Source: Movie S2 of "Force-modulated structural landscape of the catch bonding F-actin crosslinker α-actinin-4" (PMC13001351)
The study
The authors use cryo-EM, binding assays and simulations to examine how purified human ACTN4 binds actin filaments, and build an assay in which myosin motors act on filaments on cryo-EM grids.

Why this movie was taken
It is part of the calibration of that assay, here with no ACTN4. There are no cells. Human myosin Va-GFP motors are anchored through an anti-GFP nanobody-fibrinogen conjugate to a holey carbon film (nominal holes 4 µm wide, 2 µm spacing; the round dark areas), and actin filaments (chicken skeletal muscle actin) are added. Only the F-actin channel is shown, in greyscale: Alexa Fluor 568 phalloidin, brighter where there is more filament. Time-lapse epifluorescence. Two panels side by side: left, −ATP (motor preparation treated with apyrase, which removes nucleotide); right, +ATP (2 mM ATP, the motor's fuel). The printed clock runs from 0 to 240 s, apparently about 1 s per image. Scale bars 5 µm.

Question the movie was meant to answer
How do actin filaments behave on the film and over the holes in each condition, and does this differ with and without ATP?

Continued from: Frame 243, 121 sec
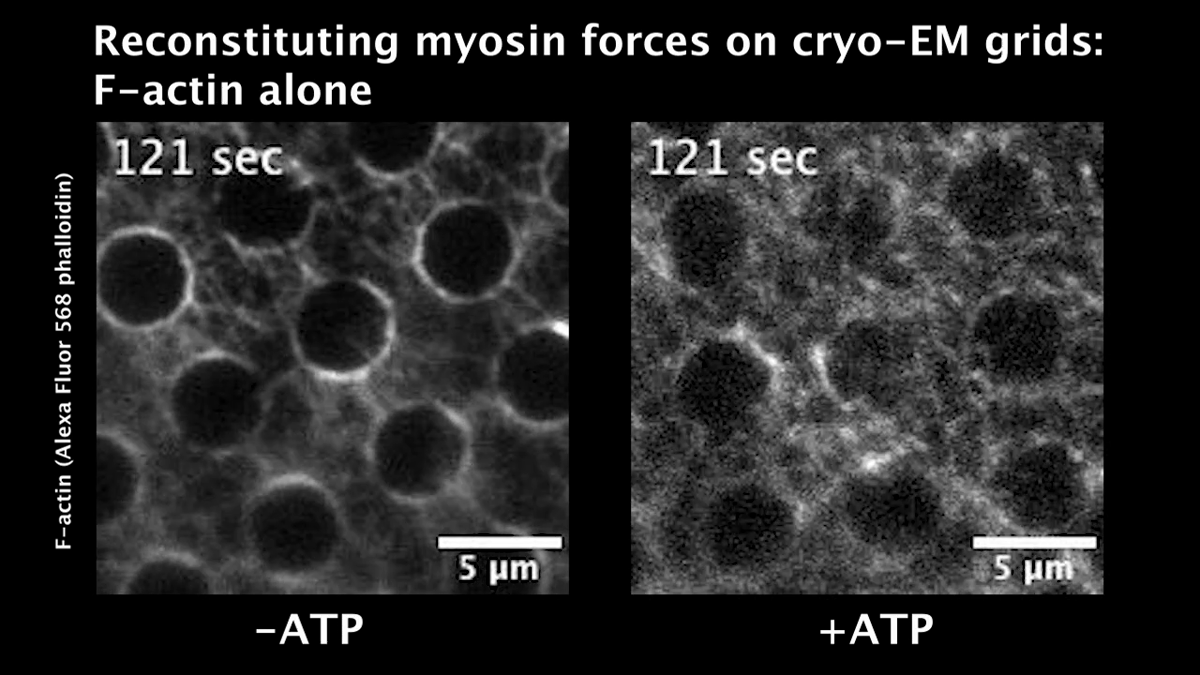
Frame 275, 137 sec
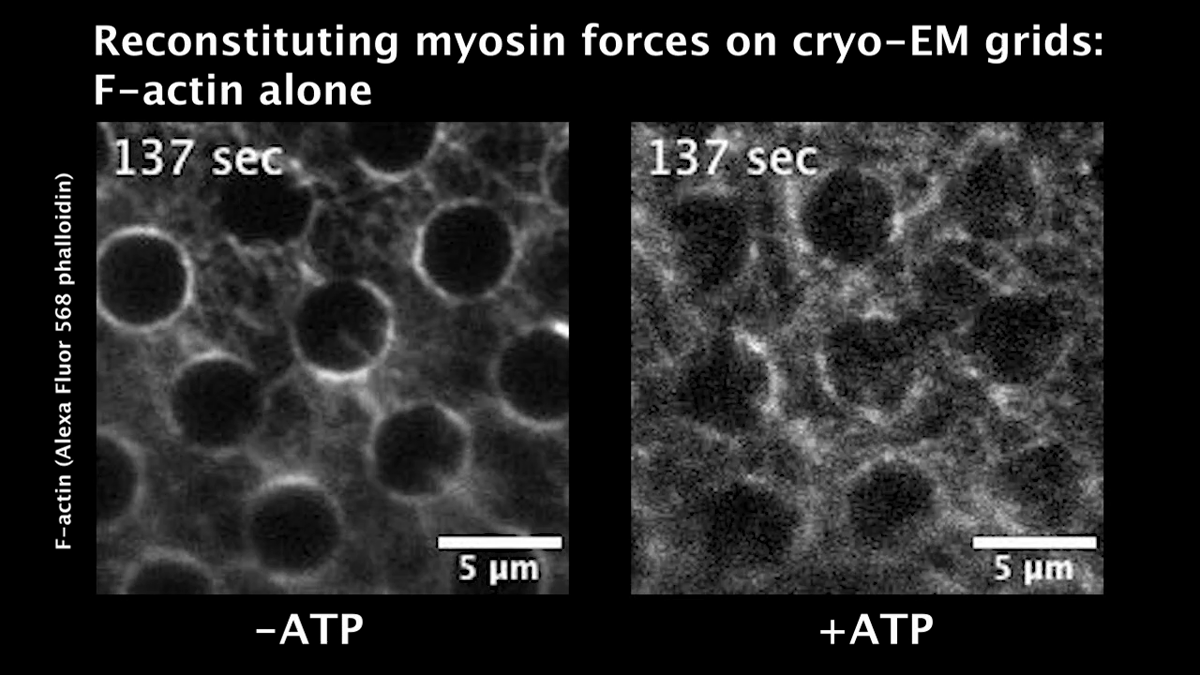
With ATP, the motors begin to redistribute actin at the central hole's long-occupied left edge, so that site was probably not permanently stalled. Its segment stays bright through about 131 s, then thins by 134-137 s, roughly 70 s after actin first lined this edge, as weak, broken arcs appear along the lower rim. Filaments may have slid around the edge, but separate capture there could look similar. The neighbouring arc, on the hole to its left, persists and reaches only about 1 µm further down the rim in 16 s, slower than free gliding, so its filaments are probably hindered or replaced as they leave.

Above the lower-middle hole, the elongated segment condenses into a compact spot by 129 s and disperses between 134 and 137 s. Actin meanwhile gathers on the upper-middle hole's right edge from 129 s, and a strand links it toward the upper-right hole by 137 s. A faint strand reaches into the upper-middle hole from its left edge at about 132-135 s and is gone by 137 s, another short-lived extension over an opening. These gains and losses remain local, without collective contraction.

Without ATP, rims and upper mesh stay fixed, consistent with rigor.

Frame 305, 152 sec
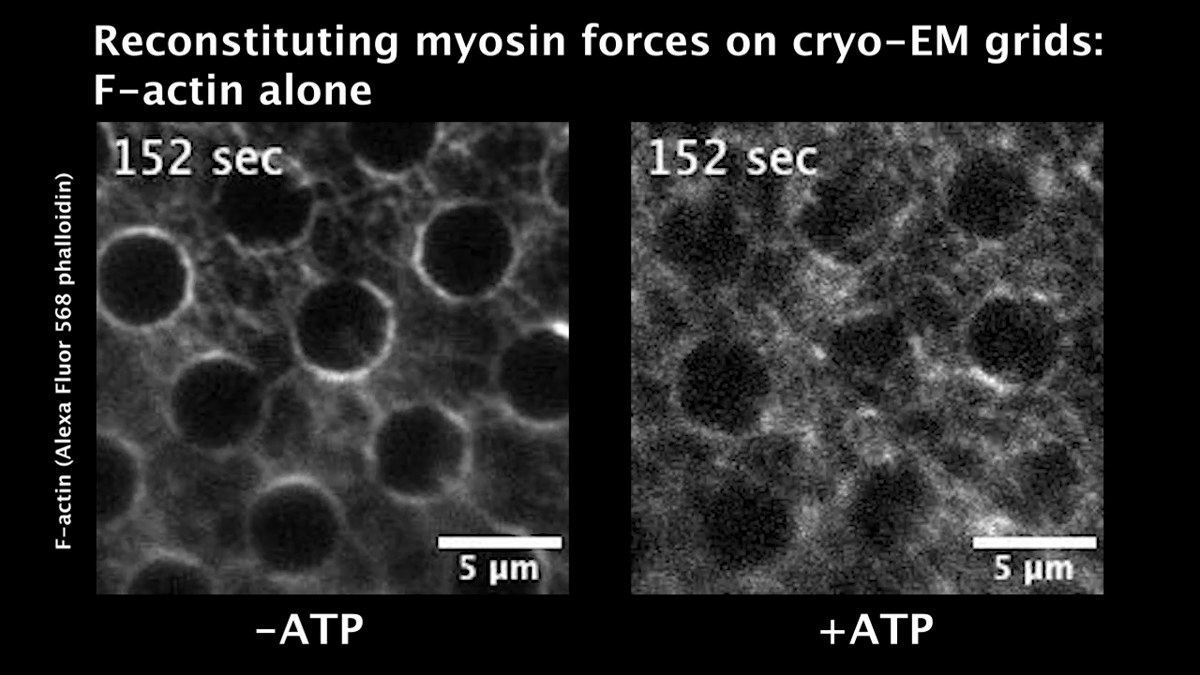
With ATP, the motors clear the two longest-held edge sites around the central film and actin gathers elsewhere. The central hole's left segment, only thinned at 137 s, survives to about 142 s and is lost by 144 s, after nearly 80 s of almost unbroken occupancy. The arc on the neighbouring hole to its left fades over the same few seconds, about 30 s after it brightened. Both sites therefore turn over; filaments probably slid off once hindering contacts released, though defocus may contribute to such a joint fade.

Actin then lines the left of the right-hand hole by 147-149 s and brightens along its lower edge by 152 s. The cluster below the upper-middle hole, brightest around 147-149 s, spreads into a diffuse patch. By 152 s a strand cuts across that hole's lower-right corner, and the central hole's dark opening looks narrowed from below, so filaments may be bridging from edge to edge there. There is still no collective contraction.

Without ATP, rims and upper mesh stay fixed, and the segment inside the central hole keeps swinging about its attachment.

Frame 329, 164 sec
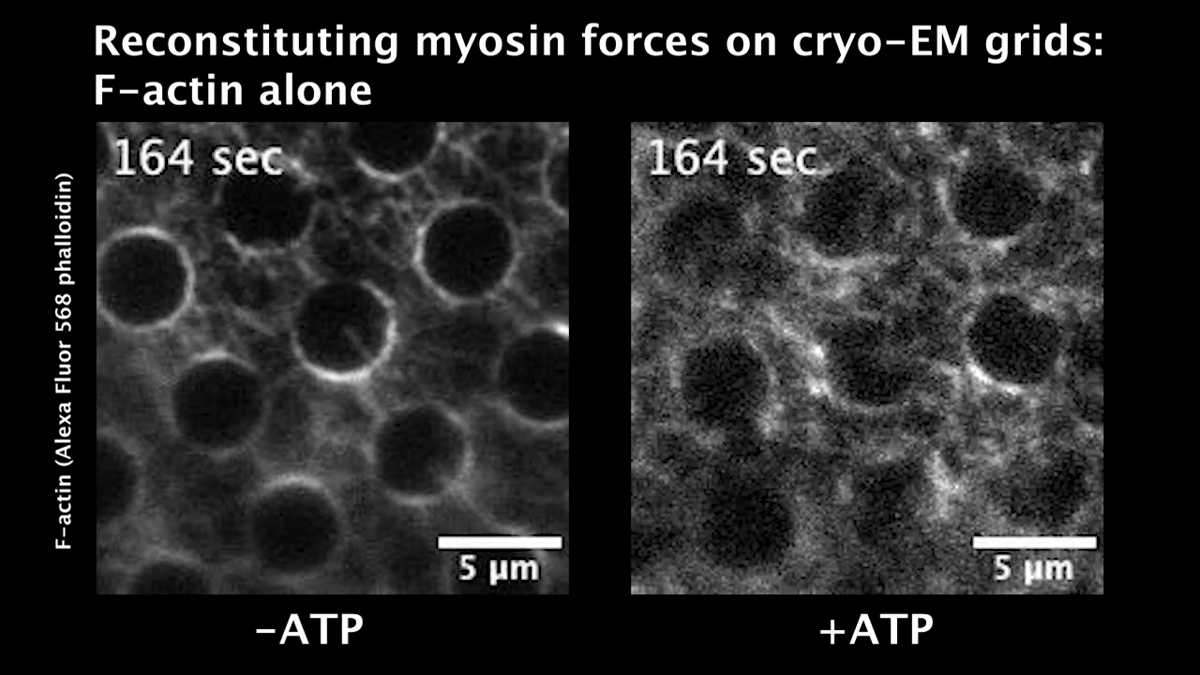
With ATP, the motors allow an edge site they had recently cleared to be restocked, so some edge positions seem to favour repeated capture. A strand running in from the upper left lines the central hole's left edge by 158-160 s, about 15 s after that site emptied, then brightens into short segments by 164 s. Local motor density or edge geometry could make such a site sticky, but chance recapture is possible.

At the right-hand hole, a strand about 5 µm long runs from the film onto the lower rim at 154 s. Its film portion breaks up by 158 s while the rim arc persists, consistent with filaments sliding onto the edge and lingering or being replaced. The possible bridges at 152 s were brief: the upper-middle hole's strand bends back to its rim by 154 s, and the central opening rounds out by 162 s. New arcs line the upper-right hole, without collective contraction.

Without ATP, rims and upper mesh stay fixed, consistent with rigor.

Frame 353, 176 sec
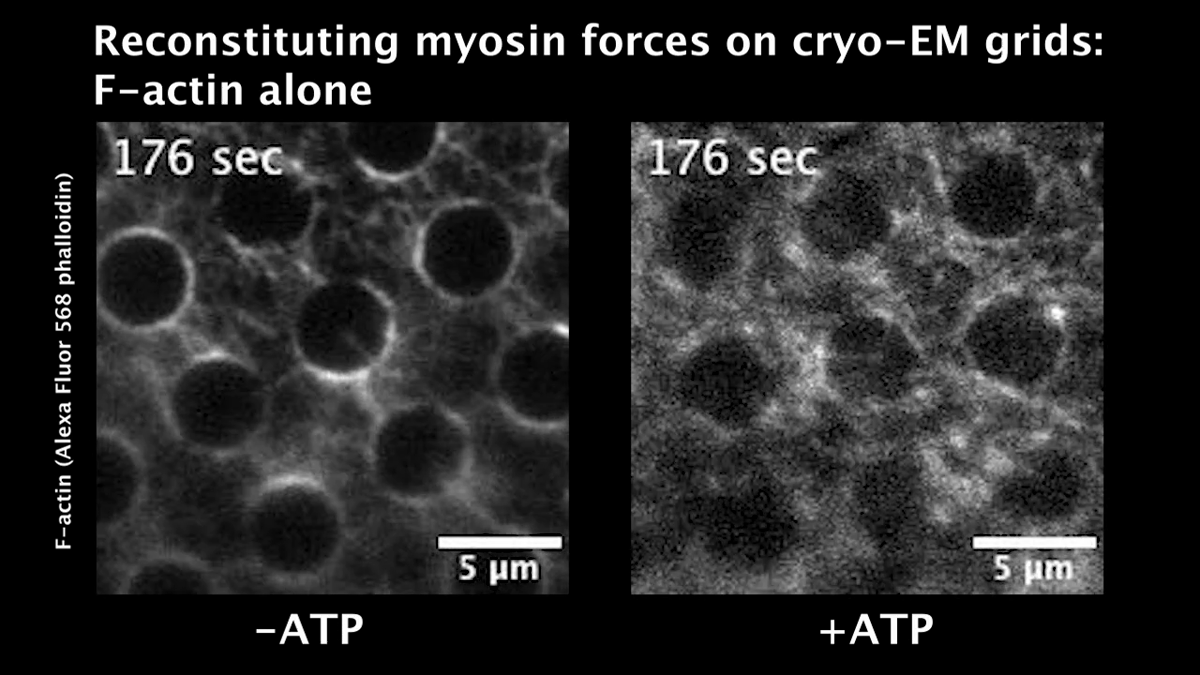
With ATP, filaments again probably leave a hole edge along a tangent, this time at the right-hand hole. Its bright lower-left arc weakens by 168 s and straightens into a strand that, by 176 s, runs past the rim onto the film on both sides, over about 6 µm. Release of edge contacts would let stiff actin straighten while other motors keep sliding it, though newly captured filaments could contribute.

The restocked left edge of the central hole merges its short segments into one arc by 170-174 s, then spreads into a diffuse patch by 176 s; actin still occupies the site, but its arrangement has changed. Thin strands reach into that hole's upper right from about 163 s, are clearest as two ends at 168 s and are lost by 170 s, so they stay suspended only for seconds. A compact spot forms on the right-hand hole's upper-right rim from 172 s, while the cluster above the lower holes loosens into scattered segments, the opposite of contraction.

Without ATP, rims and upper mesh stay fixed, consistent with rigor.

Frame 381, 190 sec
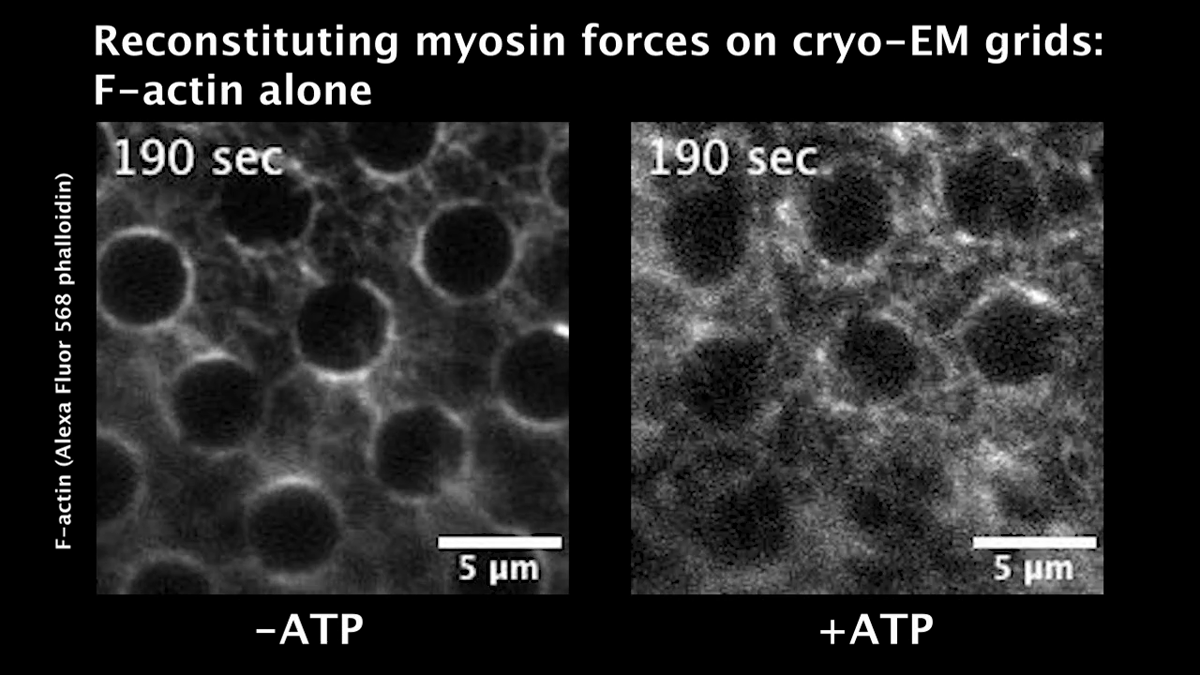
With ATP, the motors spread the compact spot on the right-hand hole's rim into a longer edge alignment. An arc covers the top of the hole by 178 s and the spot elongates by 180 s. From 183 s the brightest actin lies along the upper right. By 190 s two nearly straight stretches meet at a corner, one running slightly past the rim, as expected if stiff filaments are held at a few edge contacts and start to leave tangentially. Meanwhile, the strand below this hole breaks up by about 183 s.

The central hole's opening nearly fills with faint signal around 180 s and is clear again by 185 s. Filaments may have bridged it briefly, though defocus could contribute; the lower holes are now blurred, so actin there can no longer be read reliably. The central hole's left patch thins into broken rim segments, about 30 s after the site was restocked, and actin lines the lower edge of the upper-middle hole from about 183 s. There is still no collective contraction.

Without ATP, rims and upper mesh stay fixed, and the segment inside the central hole keeps swinging about its attachment.

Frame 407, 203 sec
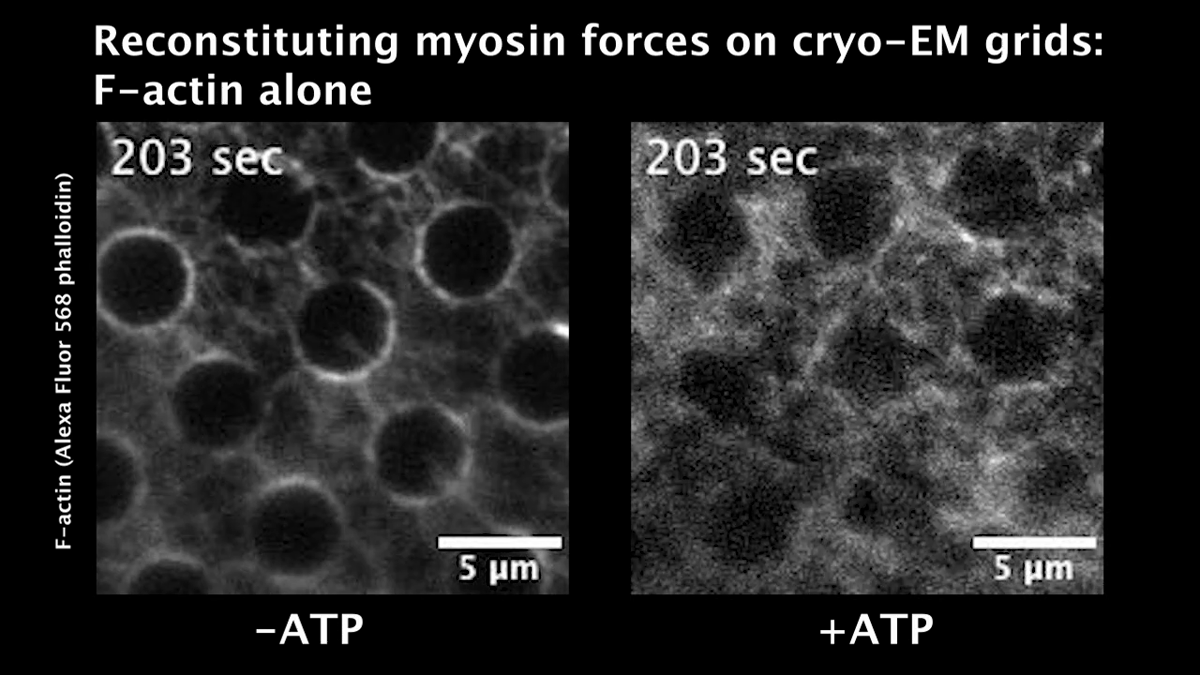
With ATP, the motors draw edge actin out into straight strands that link neighbouring holes across the film. A short segment at the lower left of the upper-right hole lengthens along that rim by 194 s. By 196-201 s it forms a straighter strand running past the rim toward the upper-middle hole, again consistent with filaments leaving tangentially. At the central hole, an arc at the upper right dominates at 192 s. A strand then appears along the upper left from 196 s and by 203 s continues faintly toward the upper-middle hole, over about 6 µm. Several gliding filaments probably align there, though fresh capture could contribute.

The right-hand hole's bright upper arc breaks up by about 198 s, and a straighter strand skims its top by 203 s. Actin still shows no collective contraction.

Without ATP, rims and upper mesh stay fixed, and the segment inside the central hole keeps its rim attachment while its free end swings, consistent with rigor anchoring.

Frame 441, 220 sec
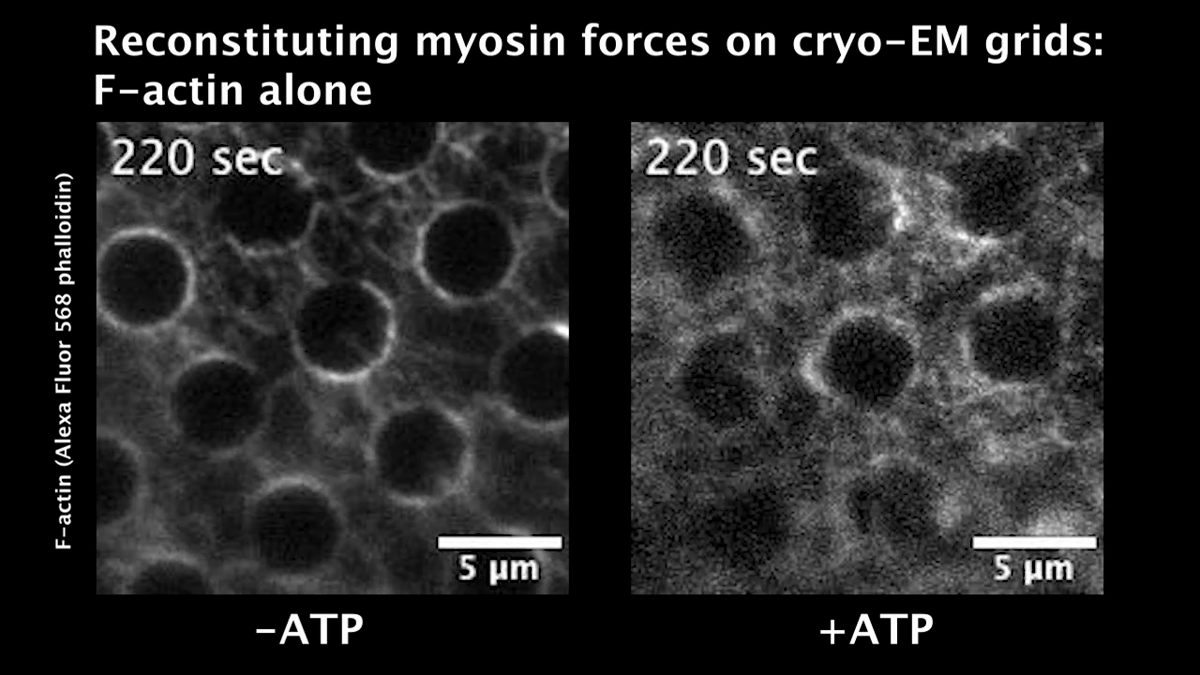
With ATP, the motors wrap actin back onto the central hole's left edge, the reverse of filaments leaving along a tangent. The strand that ran toward the upper-middle hole loses its outer part by about 211 s, while actin beside the rim bends into an angular arc covering the left and top by 214-217 s. Edge motors probably steer gliding filaments around the opening, though new capture or sharper focus could add to the arc. Actin has now returned to this edge twice after clearing, which modestly strengthens the case for a favoured capture site over chance.

Two thin strands reach into the right-hand hole from its right edge at 210-211 s and are gone by 212-213 s, so filaments still extend over openings only for seconds. The strand at the upper-right hole shortens into a bright segment on its lower edge, lasting until about 217 s and then weakening. Between 217 and 220 s, a kinked segment brightens on the upper-middle hole's right edge, possibly fed by nearby filaments. The right-hand hole gains actin along its left edge. Still, nothing contracts collectively.

Without ATP, rims and upper mesh stay fixed, consistent with rigor.

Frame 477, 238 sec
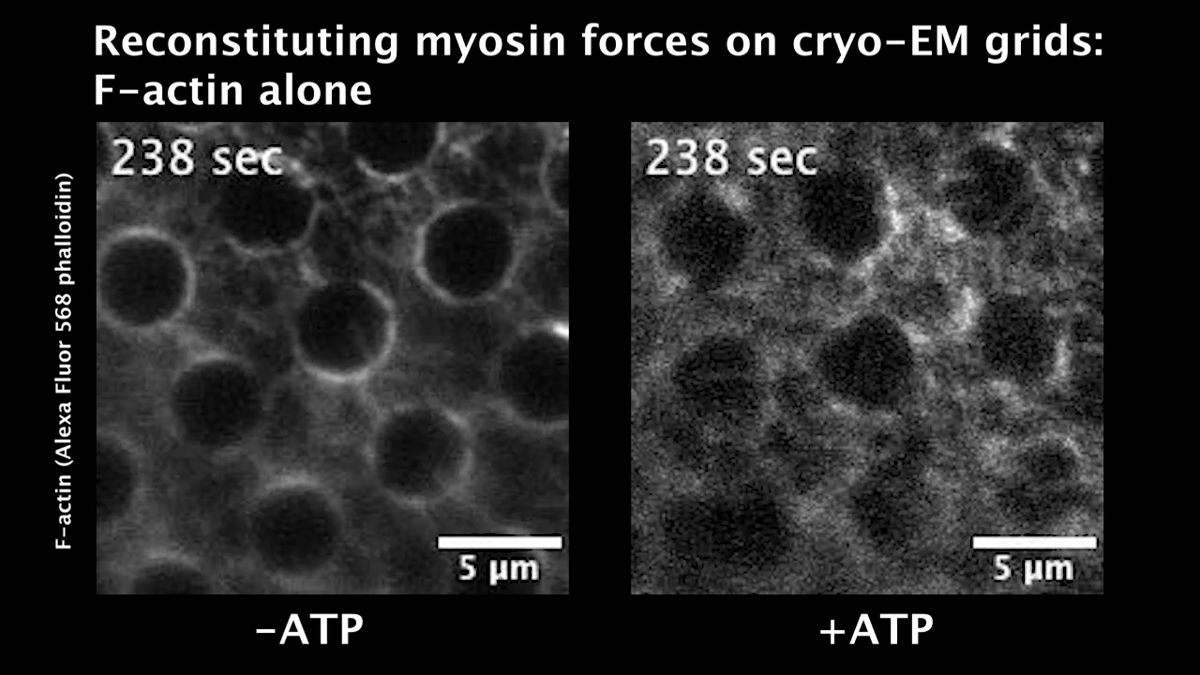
With ATP, the motors are still turning edge actin over at four minutes, so activity has not visibly run down. The central hole's left arc fades by about 229 s, making this return temporary too. Around the right-hand hole, the top arc shortens and is largely lost by 232 s, while a segment on the lower edge brightens from 226 s and then weakens. By 235-238 s, a short, straight segment stands on its right edge and a cluster on its upper left. Sliding around the rim could link these, but separate release and capture fits equally well. Thin strands cross part of the hole left of the centre at about 224-226 s and again at 236-238 s, so bridging also continues.

Actin lines the right and lower right of the upper-middle hole from 232 s, while the segment at the upper-right hole compacts into a cluster on the film between them. Such clusters stay local.

Without ATP, mesh and rims keep a recognisable arrangement to the end, although focus loss and bleaching have by now removed much of the fine detail, most of it in the lower field, so slow local release there could be missed. ATP thus turns lasting rigor attachment into continual exchange.

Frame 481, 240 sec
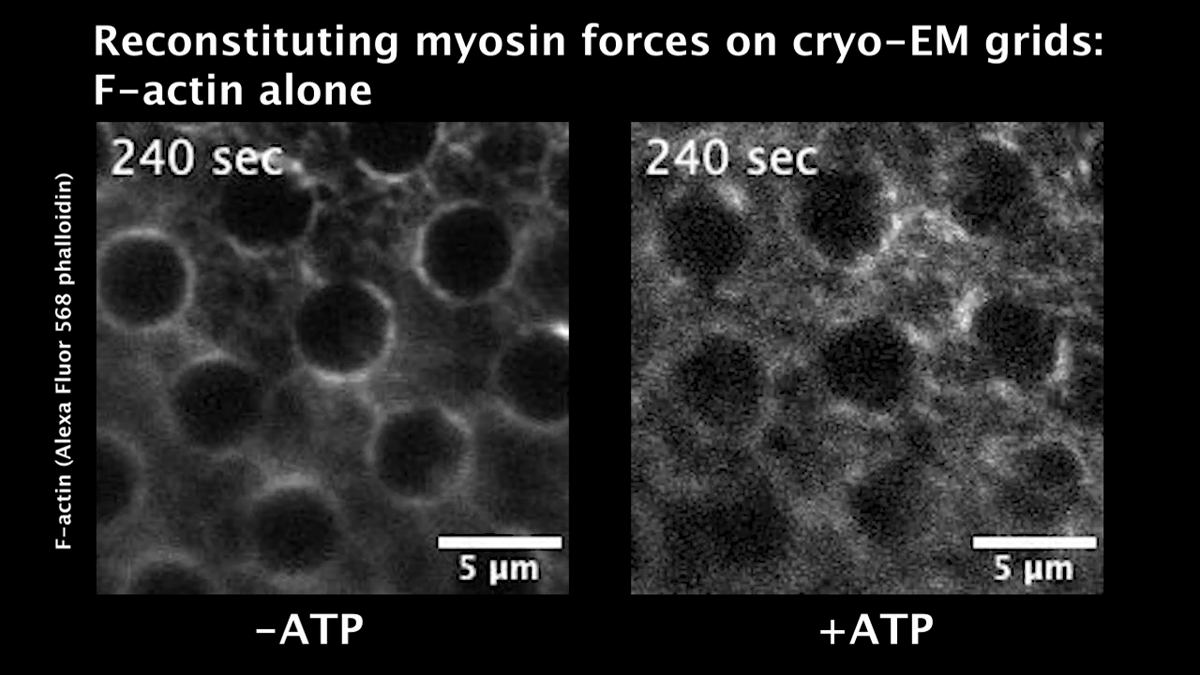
With ATP, the motors make only a small local change in these last 2 s. The actin cluster between the upper-middle and upper-right holes spreads into a thinner, bent strand that by 240 s joins the actin on the upper-middle hole's right edge, while the upper part of that edge weakens. Filaments probably slid out of overlap into a new alignment. Around the right-hand hole, the upper-left cluster and right-edge segment stay put, as expected for edge actin that has typically lasted several seconds or more.

Without ATP, the arrangement of mesh and rims is unchanged, consistent with rigor.

Over four minutes, ATP has made the actin pattern on the film lose about half its likeness to itself in 8 s, whereas without ATP the in-focus mesh barely changes over 40 s. The motors are evidently active, but the movie does not measure force on suspended filaments, and spanning strands were too brief and often too bent to show sustained tension. The absence of collective contraction has at least two possible reasons: no crosslinker connects the filaments, and these motors are fixed to the film, where they push filaments along rather than draw them together.

